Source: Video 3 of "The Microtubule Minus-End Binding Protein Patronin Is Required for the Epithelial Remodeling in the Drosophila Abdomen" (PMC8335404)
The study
The authors examine what Patronin, a protein that binds microtubule minus-ends, does in histoblasts, the epithelial cells that proliferate and migrate during metamorphosis to form the adult abdominal epidermis of Drosophila. They image microtubules and cell movement in live pupae, in wild-type cells and in cells mutant for patronin.

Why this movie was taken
It is the mutant counterpart of a wild-type movie (Video 2). It shows a histoblast homozygous for patronin-ey05252, a hypomorphic allele, from clones made by heat shock at 0 h after puparium formation (APF), filmed at 25–26 h APF. EB1-GFP (shown in grey) labels the growing plus-ends of microtubules, seen as small comets. Spinning-disk confocal, 100× objective, apical plane; single cells were cropped from the sheet using a cell outline marker, so the area outside is black. One panel, 75 frames, printed clock 0.0 to 37.0 s, about 0.5 s per frame. Scale bar 5 µm. No genotype label is printed; genotype is from the caption.

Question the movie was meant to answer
Where do growing microtubule ends appear in a patronin mutant histoblast, and how many, in which directions and how fast do they move?

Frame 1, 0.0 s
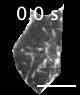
This histoblast is still building microtubules beneath its apical surface despite reduced Patronin. EB1-GFP binds the stabilising GTP-tubulin cap of a growing microtubule, so a comet marks polymerisation and fades when growth stops; shrinking or paused microtubules are largely unseen. Growth can start from a new nucleation site or from an existing, protected microtubule. In other Drosophila epithelia, Patronin sits in apical foci from which most microtubules grow; an allele designated 05252, probably this one, strongly lowers Patronin and leaves follicle cells with few microtubules, yet in oocytes its few remaining cortical foci still seed growth [PMC4943857]. The movie asks whether losing most of it changes where growing ends appear, how many there are, and how they travel.

Here, roughly a dozen or more short dashes, many around a micrometre long, lie mainly in the middle and lower cell and along its straight side, with two more in the blunt half. They lie at mixed angles: some transverse, others oblique or lengthwise. The shoulder on the opposite side is nearly comet-free, with only diffuse signal, probably unbound EB1. Growth is therefore uneven in this plane, though microtubules there may be non-growing or deeper. The brightest patches by the straight side could be several overlapping ends or a local nucleation site. The bright rim may be cortical signal or neighbouring-cell signal. A single frame gives orientation, but not direction or speed.

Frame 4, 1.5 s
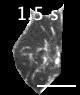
Microtubules in this cell are elongating in more than one direction. Three EB1-GFP comets in the half nearer the blunt end each advance toward that end by about 0.3–0.45 µm in 1.5 s, roughly 0.2–0.3 µm/s, with a tapering tail behind the front as the GTP cap matures and EB1 leaves. These microtubules therefore point their plus-ends the same way, and polymerisation still runs at an ordinary pace for EB1 comets in animal cells, though three tracks cannot show whether the mutation alters speed. In the middle, transverse comets creep toward the curved side, while one near the pointed end appears to shift toward that tip, so polarity looks mixed across the cell, not random everywhere.

The bright patches by the straight side stay nearly in place while comets move, which fits a persistent site of EB1 accumulation, perhaps repeated growth or a nucleation centre, better than passing ends. The shoulder remains comet-free, but 1.5 s is too short to call it inactive.

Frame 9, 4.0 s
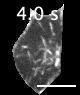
Microtubules keep growing along persistent, locally shared directions while new growing ends appear. The three EB1-GFP comets in the half nearer the blunt end continue toward it, each advancing about 0.5–0.7 µm in 2.5 s (roughly 0.2–0.3 µm/s), so polymerisation is steady. A fourth, nearer the curved side, takes a similar route. A transverse comet grows at a similar pace almost to the curved cortex, supporting the mixed polarity noted earlier.

In the middle, a compact spot at 2.5 s lengthens into an oblique dash. Near the curved side, another dash brightens at about 3 s, then extends toward that edge. These could be new nucleation, regrowth of a paused microtubule, or ends rising into the apical plane; EB1 alone cannot distinguish them. A spot now trailing the comet nearest the straight side may be a second end on the same path.

The straight-side patches persist, while the shoulder still lacks clear comets.

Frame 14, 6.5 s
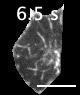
Microtubule growth now runs along several axes, with opposing polarity confirmed. In the middle, a plus-end grows toward the blunt end at about 0.25–0.3 µm/s, while one in the lower cell grows toward the pointed end by about 0.7 µm at a similar pace. Two transverse comets also grow toward the curved side. The upper one reaches the cortex; about 1.5 µm further along this side, an earlier arrival persists as a stationary spot just inside the edge, probably an end held or slowed there. The comet nearest the straight side has meanwhile run up against the blunt cortex, by about 5 s.

The central EB1 streak is now about 2 µm long and bent, and a bright spot moved up behind its tip. This fits a second plus-end following the first, perhaps on bundled microtubules, better than one long cap.

Two parallel lengthwise dashes emerge blunt-ward of the straight-side patches, consistent with growth seeded nearby, though their origin is unresolved. The patches themselves are not as fixed as earlier notes suggested: by 6.5 s they form a lobed band extended toward the pointed end, so growing ends may also run along this edge.

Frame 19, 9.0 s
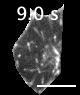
Two microtubules that shared a path now part, showing that the long central streak was indeed two growing plus-ends. The leading EB1-GFP comet advances about 0.7 µm in 2.5 s (roughly 0.3 µm/s), veering toward the shoulder, while the follower emerges beside it on a more lengthwise course. They probably ran side by side or in a loose bundle before separating.

Growth is also ending, at least in this plane, at two edges. The upper transverse comet loses its tail at the curved cortex while its spot there brightens for about a second, so its tip kept EB1 after contact. The lengthwise comet pressed against the blunt cortex shortens from behind until little but a dim remnant is left at the rim. Tails draining toward a blocked tip fit a cap that matures while growth slows; growth turning down the side of the cell, out of the apical plane, would look similar.

Replacement ends keep appearing. An oblique streak extends from the straight-side patches toward the cell middle, strengthening the case for growth starting or resuming there. Compact spots also appear in the middle at about 7.5–8.5 s; two scarcely move, perhaps young ends or microtubules growing steeply through the plane.

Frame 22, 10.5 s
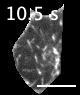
Growing microtubules now reach the cell edge while others lose their growing ends further inside. The leader of the parted pair advances about 0.5 µm in 1.5 s (roughly 0.3 µm/s) and dims as its tip nears the shoulder cortex close to the blunt end, so the shoulder is accessible to growth despite its earlier emptiness. Its follower also fades, though well short of an edge. The lower transverse comet dwindles to a faint, broken streak, and the spot held at the upper curved cortex weakens, consistent with stalled ends shedding EB1 before pausing or catastrophe.

In the middle, several compact spots lengthen into dashes at different angles. Two extend toward the blunt end, supporting young or newly in-plane growing ends over fixed EB1 clusters. An oblique dash beside one makes a V, which could be crossing or branching.

The streak from the straight-side patches shortens instead of extending inward, weakening my earlier case that it marked growth starting there.

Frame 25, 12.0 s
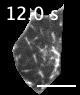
Two microtubules that formed the V are growing apart, so both arms carry plus-ends pointing away from their meeting point. One arm advances about 0.4 µm toward the shoulder and the other about 0.5 µm toward the straight side (roughly 0.3 µm/s each), opening a gap between them. Their wide angle and separation fit two crossing microtubules, although branching or growth seeded beside an existing one remains possible.

The lower transverse path has resumed growth: its broken streak becomes a solid dash, and a bright front moves about 0.3 µm toward the curved side in the last second. Either this microtubule was rescued or a second end followed it, so my suggestion that growth was ending there was premature.

The shoulder comet now stalls at the cortex, while its former follower stays faint. Another comet low in the cell grows toward the pointed end as those above head bluntward. The straight-side band looks more continuous, but individual ends within it remain unresolved.

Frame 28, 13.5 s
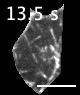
Microtubules now grow away from the straight-side band in opposing directions, which renews support for growth starting or resuming there. At the band's blunt-ward end, a bright EB1-GFP head advances about 0.3 µm. Its arc toward the pointed end sharpens and creeps on more slowly, though overlapping ends could produce the same pattern. Ahead of it, the comet nearest the straight side advances about 0.5 µm (roughly 0.3 µm/s), with its tail reaching back almost to the band.

The two arms of the V keep parting at a similar pace. The shoulder-bound arm dims as it nears the cortex, while the other, in open cytoplasm, stays clear. The lower transverse end touches the curved cortex at about 12.5 s; its trailing part dims afterwards, but EB1 at the contact point holds steady, so this tip is probably stalled or slowed with its cap still present. The central comet slows and dims well inside the cell, so contact with the edge is not required for slowing.

The faint former follower still shifts bluntward, so its dimming did not mean arrest; it may be partly out of plane. Lower down, a comet advances nearly 0.5 µm obliquely toward the far end of the arc.

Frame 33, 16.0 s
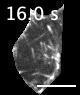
Microtubules in the lower cell now grow in opposite directions along a nearly shared line. One EB1-GFP comet runs obliquely into the far end of the straight-side arc by about 14.5 s. Another appears behind it and advances roughly 0.5 µm toward the curved side, so together they trace one arched streak. Overlapping antiparallel microtubules, or two ends seeded close together, would explain this; EB1 cannot show where their minus-ends lie.

Nearer the band, compact spots lengthen into side-by-side dashes whose heads move bluntward by about 0.8 µm. The band's bright blunt-ward head meanwhile breaks into separate dashes, so it probably contained several ends.

The central comet brightens and advances about 0.8 µm (0.3 µm/s), so the slowing and dimming I noted was only temporary. It trails the shoulder-bound arm of the V, which fades to a remnant at the cortex. The lower transverse end behaves differently: its dash condenses into a spot at the curved cortex that keeps brightening until about 16 s, which fits an end still adding tubulin against the edge, or a second end joining it. The opposite arm of the V stretches thinly toward the path of the straight-side comet, and the former follower reaches the blunt-end corner.

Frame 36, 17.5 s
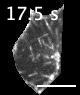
Growth keeps separating ends that had looked joined, which supports opposed plus-ends over one continuous microtubule in the lower arched streak. Its curved-side arm advances about 0.5 µm in 1.5 s (roughly 0.3 µm/s), opening a gap, while the other arm stays attached to the arc's far end. The spot at the curved edge dims but is not gone five seconds after that end arrived, and the shoulder arrival has lost its dash shape, leaving a smear at the cortex; both fit growth slowing or ending there at different rates.

The central comet continues bluntward by about 0.3 µm but gains a long, bent tail, probably from a second end following it. Ahead, the leading side-by-side dash advances about 0.5 µm. The thin opposite arm of the V nearly disappears by 17.0 s, then a sharper dash appears near its former line without clear advance; rescue, a new end or focus could explain this.

New dashes also appear in mid-cell and just inside the band, so growing ends are being replaced locally. The straight-side comet thins toward the blunt edge, with a faint front ahead of its bright body that may belong to another microtubule.

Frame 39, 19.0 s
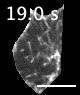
Microtubules growing along different axes now meet, with different outcomes. The sharper dash near the V's former line grows toward the straight side and bluntward by about 0.5 µm in 1.5 s, reaching the lengthwise streak there. Its advance makes it a growing end, not just a change of focus. The leading side-by-side dash instead stalls beside the place this one started, perhaps because of steric contact with a crossing microtubule, though a spontaneous pause would look the same.

At the blunt cortex, a bright EB1-GFP spot appears at 18.0 s and persists, supporting a separate front ahead of the straight-side comet. The central comet advances about 0.6 µm (0.4 µm/s), leaving its supposed follower behind as a dash bright at its opposite end, so my follower reading now looks doubtful.

The lower curved-side arm still grows at about 0.3 µm/s. Near the curved side, two small spots strengthen, so ends may be starting or resurfacing there too.

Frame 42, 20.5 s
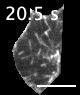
Microtubules are growing past the crossing that seemed to block one of them. The leading side-by-side dash moves about 0.7 µm further bluntward in 1.5 s (0.4–0.5 µm/s), drawing out a long, bent tail. The stall noted at 19.0 s was therefore brief at most, and steric contact did not stop this end. Beside it, EB1-GFP brightens into a compact spot where a parallel lengthwise path meets the transverse streak, and the spot scarcely moves. A second end may be paused there, or signals from two crossing ends may overlap.

The two small spots near the curved side lengthen into parallel dashes whose fronts move about 0.4–0.6 µm toward that edge, showing that they were growing ends. A hooked comet in mid-cell also grows curved-sideward, while another beside the central comet heads bluntward, so polarity remains locally mixed.

The central comet slows to about 0.2 µm/s. The lower arm dims along its length as it crosses the last stretch, but its tip brightens as it meets the curved cortex at about 20.5 s, so contact did not at once cost this end its cap.

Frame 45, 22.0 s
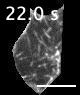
Two microtubules that crossed near the blunt end separate, and only one keeps growing clearly. The compact EB1-GFP spot draws out into a dash whose front advances about 0.4–0.5 µm bluntward (0.3 µm/s), clearing the transverse path, so it was a growing end, not just overlapping signals. The transverse end shortens to a nearly stationary dash, consistent with slowing as its cap decays. The spot at the blunt cortex fades too, suggesting that growth ended there.

The leading side-by-side end continues bluntward but dims, and a second prong separates from its tail, so that bent tail probably contained another microtubule. The central comet reaches toward the shoulder, also dimming.

The hooked comet and the paired dashes keep growing toward the curved side, preserving mixed polarity. At the lower curved edge, EB1 on the arrived end peaks about a second after contact, at 21.5 s, and is still strong at 22.0 s. An end pushing against the cortex with its cap intact would do this, as would a second end arriving behind it. New spots beside the straight-side band may be starting ends.

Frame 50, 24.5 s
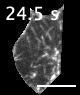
Growing ends still arise beside the straight-side band and in mid-cell, while several older ends stall. A compact EB1-GFP spot inside the band brightens, then extends by 24.0 s into a dash pointing toward the curved side, consistent with a newly seeded or rescued end. In mid-cell, two ends each advance about 0.7 µm (0.3 µm/s), one toward the curved side and the other toward the pointed end, so opposing polarity persists.

Near the blunt end, two comets advance about 0.6 µm bluntward. The transverse end that had nearly stopped also moves again, slowly: it lengthens by about 0.4 µm toward the straight side (under 0.2 µm/s), across the bluntward track, so its stall was a pause or another end took over its path. Behind one bluntward comet, a bright segment lags and its tip creeps toward the pointed end; an antiparallel end or sideways microtubule movement could explain this.

The paired dashes converge at the curved cortex, the lower arriving at about 0.25 µm/s. The shoulder comet instead shrinks to a stationary spot short of the edge, suggesting a stall. The signal at the lower curved edge mostly fades, while a spot further inside brightens without advancing.

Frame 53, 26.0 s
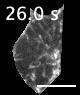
Microtubules still grow steadily outward along shared tracks while ends nearest the edges lose their caps. The EB1-GFP comet ahead of the straight-side band advances about 0.45 µm bluntward and toward the shoulder (0.3 µm/s). Behind it, a second dash sharpens along the same line, suggesting another plus-end following that path from near the band. Two other comets in the blunt half creep about 0.3 µm toward the edge and dim, one reaching the shoulder cortex.

The upper of the paired ends at the curved cortex fades, but the lower persists, so arrival there does not switch off growth signal at once. The lagging segment I thought crept toward the pointed end simply dims in place, weakening the antiparallel reading.

Lower down, opposing growth continues: one end advances about 0.5 µm curved-sideward and another about 0.4 µm toward the pointed end. The stationary spot beyond them stretches pointed-ward, so it may be starting to grow. The newly extended dash from the band gains about 0.5 µm, then slows and dims.

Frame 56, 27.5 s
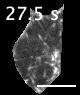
Following ends are catching up with slowed leaders, so several microtubules probably share each of these paths. In the blunt half, the leading EB1-GFP comet barely advances after 26.5 s while the second front on its line moves about 0.35–0.4 µm (0.25 µm/s), narrowing the gap. Separate movement supports two plus-ends, perhaps in a loose bundle. Where the slow transverse end was heading, near the corner between blunt edge and straight side, a compact spot appears at 27.5 s; that end may have stalled there, or another may be surfacing.

The stationary spot near the shoulder lengthens and its front advances about 0.4 µm to the cortex, so the stall I noted at 24.5 s was a pause or was followed by rescue. The thinner shoulder comet fades after contact.

Low in the cell, the stretching spot resolves into two parallel dashes; the one nearer the tip grows pointed-ward by about 0.45 µm, confirming it as a growing end. The neighbouring pointed-ward comet stops and thins, and the transverse one slows to about 0.2 µm/s. A transverse line briefly looks continuous from mid-cell to the curved cortex, then breaks into segments, fitting aligned separate ends better than one long cap.

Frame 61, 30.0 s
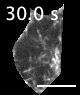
Microtubules that had slowed now resume growth, so slowing in this cell is often a pause rather than the end of growth. The transverse end in the lower cell barely moves until 28.5 s, when its EB1-GFP shrinks to a compact spot. It then regrows into a streak and advances about 0.7–0.8 µm toward the curved side in 1.5 s (roughly 0.5 µm/s), consistent with rebuilding of its GTP cap, although a following end could take over.

In the blunt half, the leading end also speeds up after 28.5 s, to about 0.35 µm/s, and bends from the shoulder toward the blunt end. Its follower dims, so the catching-up I described was only temporary. The compact spot near the blunt and straight-side corner peaks at 28.5 s without moving, then dims, as expected of a stalled end losing its cap.

The shoulder comet holds at the cortex for about a second, then merges with the edge, and the line at the upper curved cortex fades by 30.0 s. In mid-cell, one spot brightens and lengthens without clear advance, and an oblique dash sharpens near the band. Near the pointed end, a new spot appears beside the cell edge as the pointed-ward comet fades.

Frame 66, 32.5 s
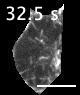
Microtubules that shared a path in the blunt half are fanning apart, so this track held at least three growing ends, including ones hidden when I described the follower as simply dimming. The leading EB1-GFP comet bends back toward the corner between shoulder and blunt edge, advancing about 1.2 µm in 2.5 s (roughly 0.5 µm/s) to the cortex. Behind it the trail forks by about 31.0 s: one end grows bluntward at a similar pace, while another extends more slowly toward the shoulder. A bright spot at this second dash's base stays put, perhaps crossing or overlapping ends, or a site of renewed growth.

The lower transverse end reaches the curved cortex at about 0.3 µm/s, then creeps and thins after 31.0 s, again consistent with the edge slowing growth.

In mid-cell, an oblique dash gives way to a bright arch that lengthens toward the straight-side band. Inward growth or a second, overlapping end would fit. The band itself remains the strongest EB1 accumulation.

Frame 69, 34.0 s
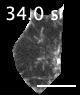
Microtubules in the blunt half keep growing along the diverging paths, and the bright EB1-GFP spot at the fork proves not to be fixed. From 33.5 s it loses its round shape, and by 34.0 s a short oblique dash extends about 0.5 µm from it toward the curved side, so it probably included a starting, resuming or crossing end. The bluntward end advances only about 0.3 µm (0.2 µm/s), slower than before, and the shoulder-bound one less still. At the corner, the comet's tail dwindles to a short remnant, consistent with its cap decaying after growth stalled at the cortex.

In mid-cell, the arch's straight-side arm fades while its bright part shifts slightly curved-sideward, weakening my inward-growth reading. Low in the cell, separate dashes line up into a thin transverse line nearly 3 µm long, again fitting several ends on one path. The straight-side band condenses to a compact spot flanked by fainter streaks, so its make-up is changing even as the site persists.

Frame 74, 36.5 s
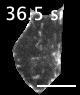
Microtubules still grow in opposing directions in both the middle and the blunt half, so mixed polarity persists almost to the end of the movie. The bluntward EB1-GFP comet advances about 0.5–0.6 µm, slowly until 35.0 s and then faster. A second bright front sharpens behind it and separates by 36.5 s, showing that another plus-end was following. The oblique dash at the fork grows about 0.5 µm the other way, toward the curved side and pointed end (0.2 µm/s), while the shoulder-bound dash dwindles.

In mid-cell, the arch's bright part advances about 0.7 µm curved-sideward (0.3 µm/s), so this end grows outward, not inward as I first suggested. The lower transverse line shrinks to a compact dash with little advance, consistent with several caps decaying.

Near the curved side, a spot appears at 34.5 s, reaches the cortex about a second later and persists. The straight-side spot spreads into a band with an inward branch, again fitting local growth or overlapping ends.

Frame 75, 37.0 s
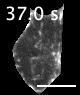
Half a second is too short for much growth, so this last step mainly separates neighbouring ends. Low in the cell, the compact dash resolves into two nearly parallel EB1-GFP dashes, supporting at least two microtubules on that path, though a single frame cannot show that both are growing. The inward branch of the straight-side band now looks like a separate spot, which weakens my reading of a continuous branch. The fork's oblique dash concentrates at its curved-side end, where its front was heading, while the bluntward pair barely advances.

Across the movie, this mutant histoblast keeps polymerising apical microtubules. The ends that can be followed longest advance at about 0.25–0.3 µm/s, with pauses and brief runs near 0.5 µm/s; ends repeatedly appear near the straight side and in mid-cell and grow along opposing axes. Residual Patronin or other minus-end and nucleation factors probably sustain this; in mutant oocytes, the few Patronin foci that remain still seed growth [PMC4943857]. Whether comet number, speed or mixed polarity is altered cannot be told from this one cell; EB1 cannot show minus-end positions or total microtubule density.

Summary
This patronin-mutant histoblast kept building apical microtubules throughout 37 s. EB1-GFP binds the caps of growing plus-ends, so comets show polymerisation but not minus-ends or non-growing microtubules. At 0 s, roughly a dozen or more dashes lay mainly in mid-cell, lower cell and along the straight side, leaving the shoulder nearly empty. By 6.5 s, ends were growing toward the blunt end, pointed end and curved side. Some reached the shoulder by 10.5–13.5 s, so that region was accessible to growth. Ends apparently sharing paths separated at 9.0 s and again at 30–32.5 s, fitting loose bundles. Ends slowed or stopped at cell edges, but several kept or gained EB1 for 1–3 s after arriving before fading. Others dimmed inside the cell, and some apparently resumed, as at 22.5–24.5 s and 28.5–30.0 s. New spots lengthened into moving dashes in mid-cell and near the straight side, replacing lost ends. Residual Patronin or other minus-end and nucleation factors probably sustain this growth. Opposing directions persisted at 36.5 s; the typical signal fell gradually by about a fifth over the movie, as bleaching would produce.

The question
The movie answers this partly. New comets appear repeatedly in mid-cell (7.5–10.5 s, 24.0–24.5 s), near the curved side (19.0–20.5 s) and beside the straight-side accumulation (13.5, 24.5 s). About 7–17 comets can be separated at a time, 13 on average, but overlap makes this a minimum. Directions are mixed: many upper-cell ends grow bluntward, while middle and lower ends also head toward the curved side or pointed end (6.5, 20.5, 26.0 s). Ends that can be followed for several seconds advance mostly at 0.25–0.3 µm/s, with pauses and brief runs near 0.5 µm/s. Measured the same way, the one wild-type cell of Video 2, about twice as large, has a similar comet density (about 0.35 per µm² in both). Its comets move faster by three tracking methods (medians 0.28–0.46 against 0.19–0.26 µm/s) and seem somewhat better aligned with the long axis. With one cell per genotype, different image resolution and reliance on the printed scale bars, this hints at slower growth in the mutant but cannot establish Patronin's effect. Focus changes can mimic new ends, so appearance sites are not proven nucleation sites.

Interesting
First, EB1 stays concentrated along the straight side while its shape changes (0–37 s). This could be a local nucleation or regrowth site, or overlapping ends. I am confident it persists, but not of its cause; neighbouring-cell signal could contribute near the crop. The wild-type cell also gathers bright streaks along one lateral edge, so such an accumulation need not be a mutant trait. Image it with γ-tubulin, residual Patronin and a membrane marker, then watch regrowth after local microtubule severing.

Second, plus-ends follow one another and then diverge (9.0, 30.0–32.5 s). Loose bundles or repeated growth from one site could explain this. Shared paths are moderately certain, bundling less so. Label tubulin with EB1 and use super-resolution imaging; test crosslinker loss.

Third, EB1 can build up where ends meet the edge. At the curved side it peaks about 1–3 s after arrival (8.5, 16.0, 21.5 s) and one site stays raised for some 7 s (12.5–19.5 s), while other arrivals fade sooner. Cortical capture could prolong contact, the end could keep growing down the side of the cell, or a second end could arrive; rim signal complicates the measurement. Different dwell times are moderately certain; capture is speculative. Measure dwell with a cortex marker, in three dimensions, with and without CLASP or spectraplakin.

